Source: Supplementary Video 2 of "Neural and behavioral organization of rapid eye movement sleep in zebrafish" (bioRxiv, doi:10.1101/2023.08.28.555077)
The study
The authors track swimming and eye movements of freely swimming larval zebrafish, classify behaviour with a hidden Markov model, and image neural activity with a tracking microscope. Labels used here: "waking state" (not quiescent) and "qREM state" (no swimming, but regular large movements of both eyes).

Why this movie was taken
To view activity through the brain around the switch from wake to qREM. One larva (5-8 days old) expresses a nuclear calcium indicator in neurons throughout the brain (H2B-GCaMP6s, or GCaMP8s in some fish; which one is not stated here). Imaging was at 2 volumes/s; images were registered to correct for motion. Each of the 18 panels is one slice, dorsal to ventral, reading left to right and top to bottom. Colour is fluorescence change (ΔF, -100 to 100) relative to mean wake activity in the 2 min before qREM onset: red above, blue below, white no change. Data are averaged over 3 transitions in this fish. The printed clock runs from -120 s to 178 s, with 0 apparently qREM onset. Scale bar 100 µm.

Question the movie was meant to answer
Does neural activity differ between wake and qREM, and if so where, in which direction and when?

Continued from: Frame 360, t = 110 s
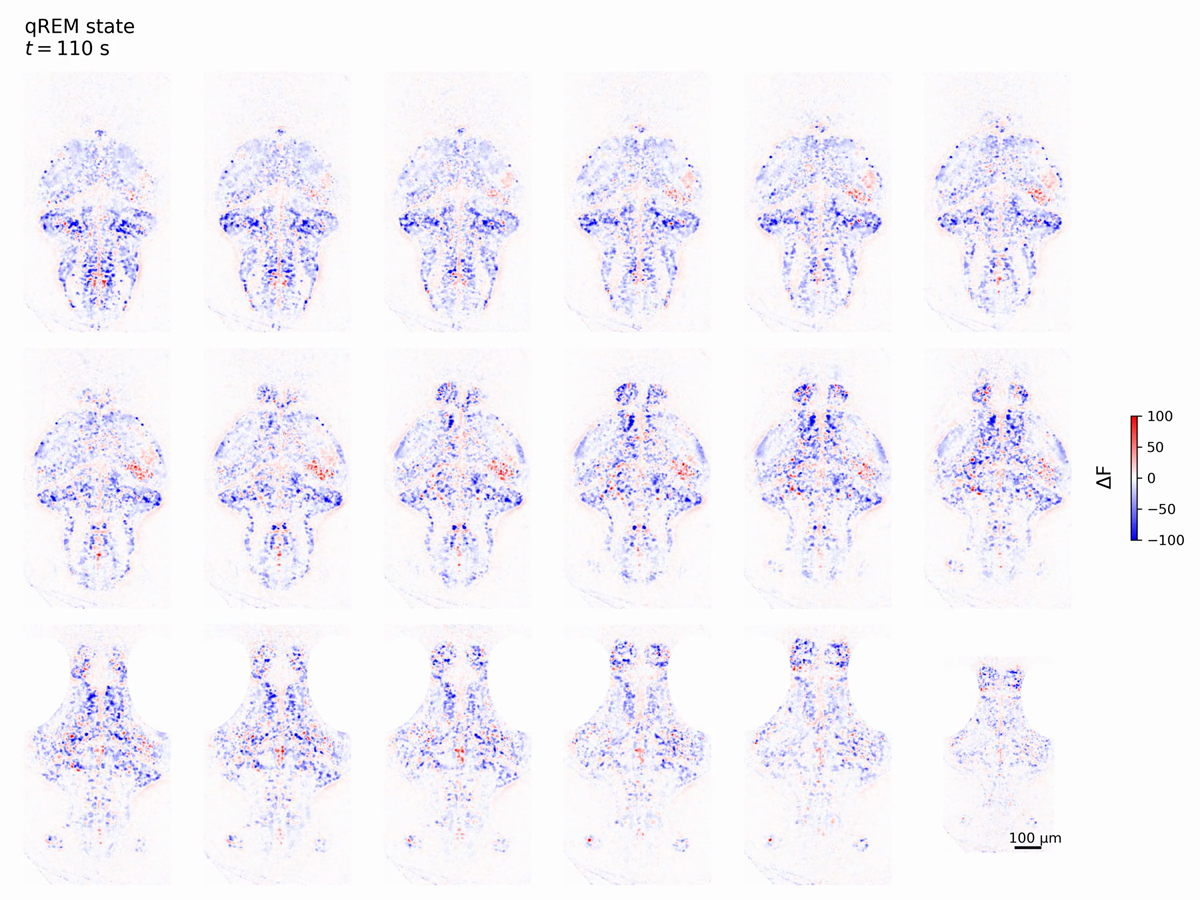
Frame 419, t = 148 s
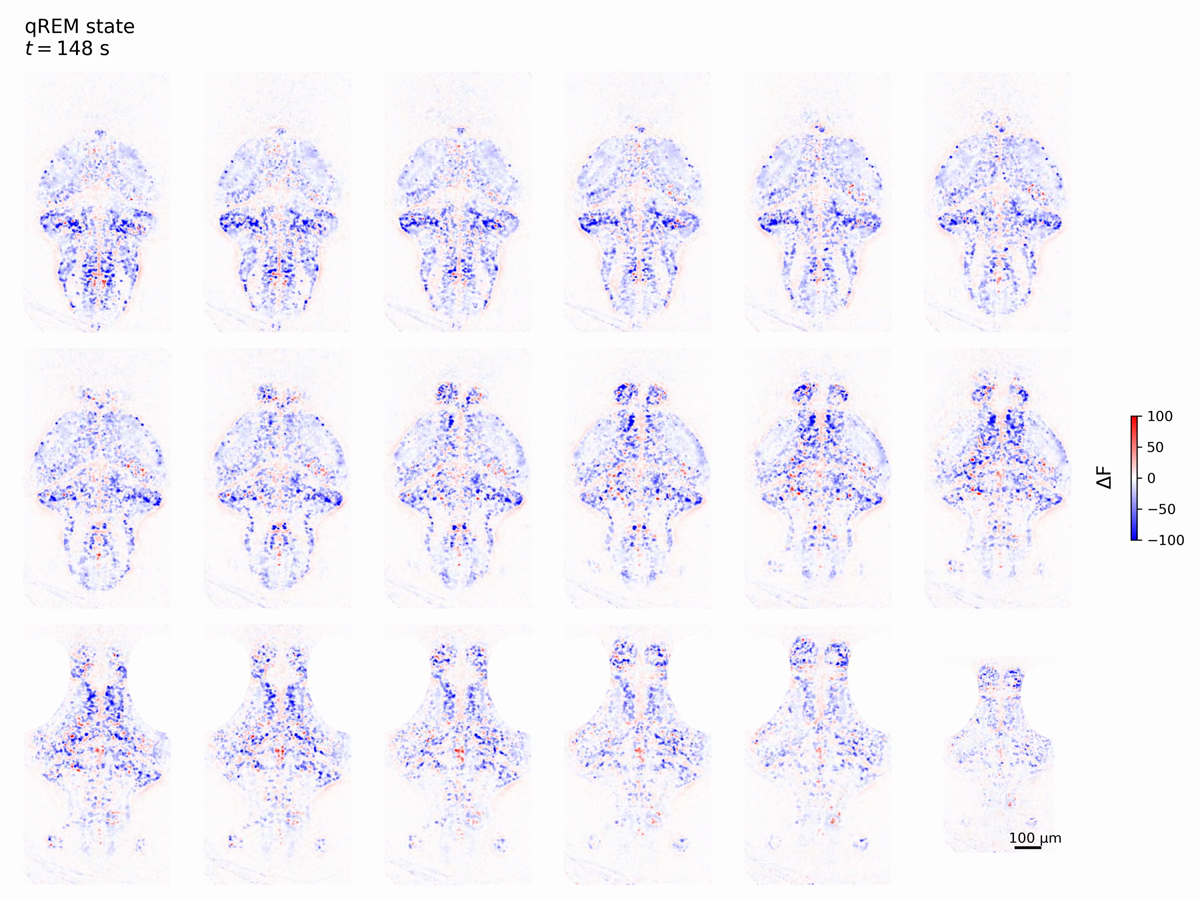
The larva stays in deep qREM, and its motor circuits show no second lightening like the one at 100 s. Cerebellum, hindbrain columns and telencephalon remain low on both sides, as does the matched medial hindbrain pair. The deep and caudal midline hindbrain groups stay active, so selective activity persists within the quiet.

In the tectum, the caudolateral response peaks near 114 s, is still strong at 124 s and has largely faded by 134 s. A smaller response at the same place follows at 136 to 140 s, and only a few nuclei remain raised at 148 s. That outlasts one brief input followed by calcium decay, suggesting repeated or sustained drive, perhaps from a held gaze or a recurring assembly. Other tectal responses are weaker: rostromedial nuclei on the same side from about 116 to 126 s, faint rostral patches at 122 and 130 to 134 s, and a small medial group in the opposite tectum at 140 s. By 148 s both tecta are mostly quiet.

A small one-sided group in ventral caudal hindbrain brightens at 146 to 148 s. It was at least as bright at times between 60 and 90 s, so it flickers on its own schedule, though slight tissue movement could contribute.

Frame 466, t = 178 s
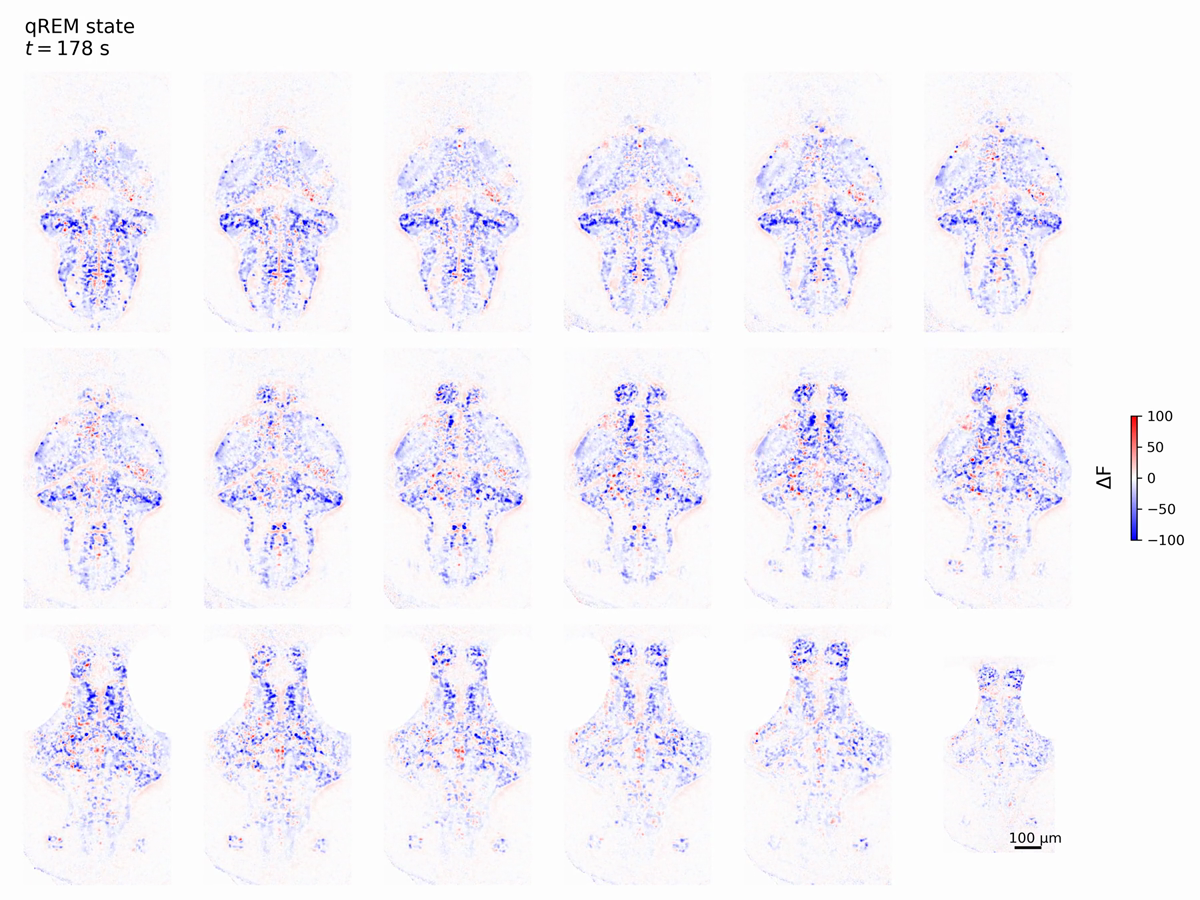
The larva stays in qREM to the end of the movie, its motor circuits quiet while its tecta keep responding. Cerebellum, hindbrain columns, telencephalon and the matched medial hindbrain pair remain low, about 190 s after the decline began, and the midline hindbrain groups stay active though slightly weaker. The ventral caudal hindbrain group fades within seconds and brightens faintly again at 174 to 178 s, so it is intermittent.

The caudolateral tectal site active from 108 s responds again, weakly, at 158 to 162 s and once more at 172 to 178 s, with a diffuse patch beside its nuclei. Recurrence at one site fits repeated gaze positions or a recurring assembly. From about 172 s the opposite rostral tectum also brightens, with rostromedial nuclei and a ventral extension, peaking near 176 s, probably fresh retinal input.

Overall, qREM in this fish lowers motor and telencephalic activity, beginning before labelled onset, while midline hindbrain groups rise and episodic tectal responses continue. The level floor from about 40 s, the brief recovery at 100 s and the rising midline cells argue against bleaching alone, but three transitions and no recorded return to wake limit certainty.

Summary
The larval brain turns sensory input into swimming and gaze movements, and nuclear GCaMP reports the spiking of its neurons over seconds. In wake, cerebellar and hindbrain neurons alternated between bouts (about −120 to −112, −46 and −26 to −20 s) and pauses. Paired anterior-hindbrain groups often took opposite signs and swapped sides, probably reflecting turning or gaze, while tectal activity shifted separately. Hindbrain midline cells did the reverse of the motor regions, dipping in each bout.

From about −16 s, hindbrain columns, then cerebellum and telencephalon, fell nearly symmetrically. They were low at the labelled onset, sank until about 40 s and then held steady to 178 s, apart from a slight lift at 12–16 s and a partial recovery near 100 s. Lost swim drive or arousal could explain the fall without active inhibition, but its slow tail is longer than calcium decay alone would give.

As the motor regions fell, deep and caudal midline hindbrain groups rose, levelled off by about 8 s and stayed active. Tectal neurons kept responding in episodes (12, 28, 56, 92, 108–124 and 172–178 s), sometimes as a diffuse patch followed by nearby nuclei, which fits retinal input.

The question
Yes for this fish, within limits. Activity differs between states over most of the brain: about four fifths of the active brain area shown lies below its wake mean from 20 s on, most strongly cerebellum, hindbrain columns and telencephalon (0, 62 and 178 s against −120 and −46 s). A minority rises, most clearly the deep and caudal midline hindbrain groups. Tectum is low on average but responds episodically. The change precedes the label, which switches at −2 s: hindbrain columns pass their wake mean near −16 s and complete half their fall by about −10 s, with midline cells rising over the same seconds. Calcium decay and averaging blur this timing. The floor after 40 s, the recovery near 100 s and the opposite sign of the midline cells argue against bleaching alone, but a small contribution cannot be excluded. A faint rise along tissue edges also shows that some image change accompanies the state. Three transitions from one fish, no variability measure and no recorded return to wake leave generality and reversibility open.

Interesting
First, midline hindbrain cells oppose the motor regions throughout: they dip in bouts, rise as qREM begins and weaken at the 100 s recovery. The deep cluster fits superior (dorsal) raphe, which is more active when larvae stop swimming and suppresses swimming when driven in other work [PMC13384494]; interpeduncular or oculomotor cells remain possible. The activity is fairly certain, the identity is not. Registering to a brain atlas, imaging a serotonergic marker line and silencing the cells would show whether they help maintain qREM or only follow stillness.

Second, tectal responses recur at a caudolateral site (108–124, 138, 158–162 and 172–178 s) and in rostral tectum without motor restarts of wake size. In another qREM recording from the study both eyes step together about every 3 s, far more often than these responses, so eye movements do not evoke one each time in the average. Tectal assemblies also fire without retinal input [PMC6021757]. Aligning single episodes to eye position, then repeating in darkness or after eye removal, would separate these.

Third, a matched medial hindbrain pair dims strongly from about −12 s, is near its floor by onset while cerebellum is still sinking, and recovers only partly near 100 s. It may carry arousal or swim drive. The dimming is clear, the role and identity are guesses. Marker lines and optogenetic activation during qREM would test it.

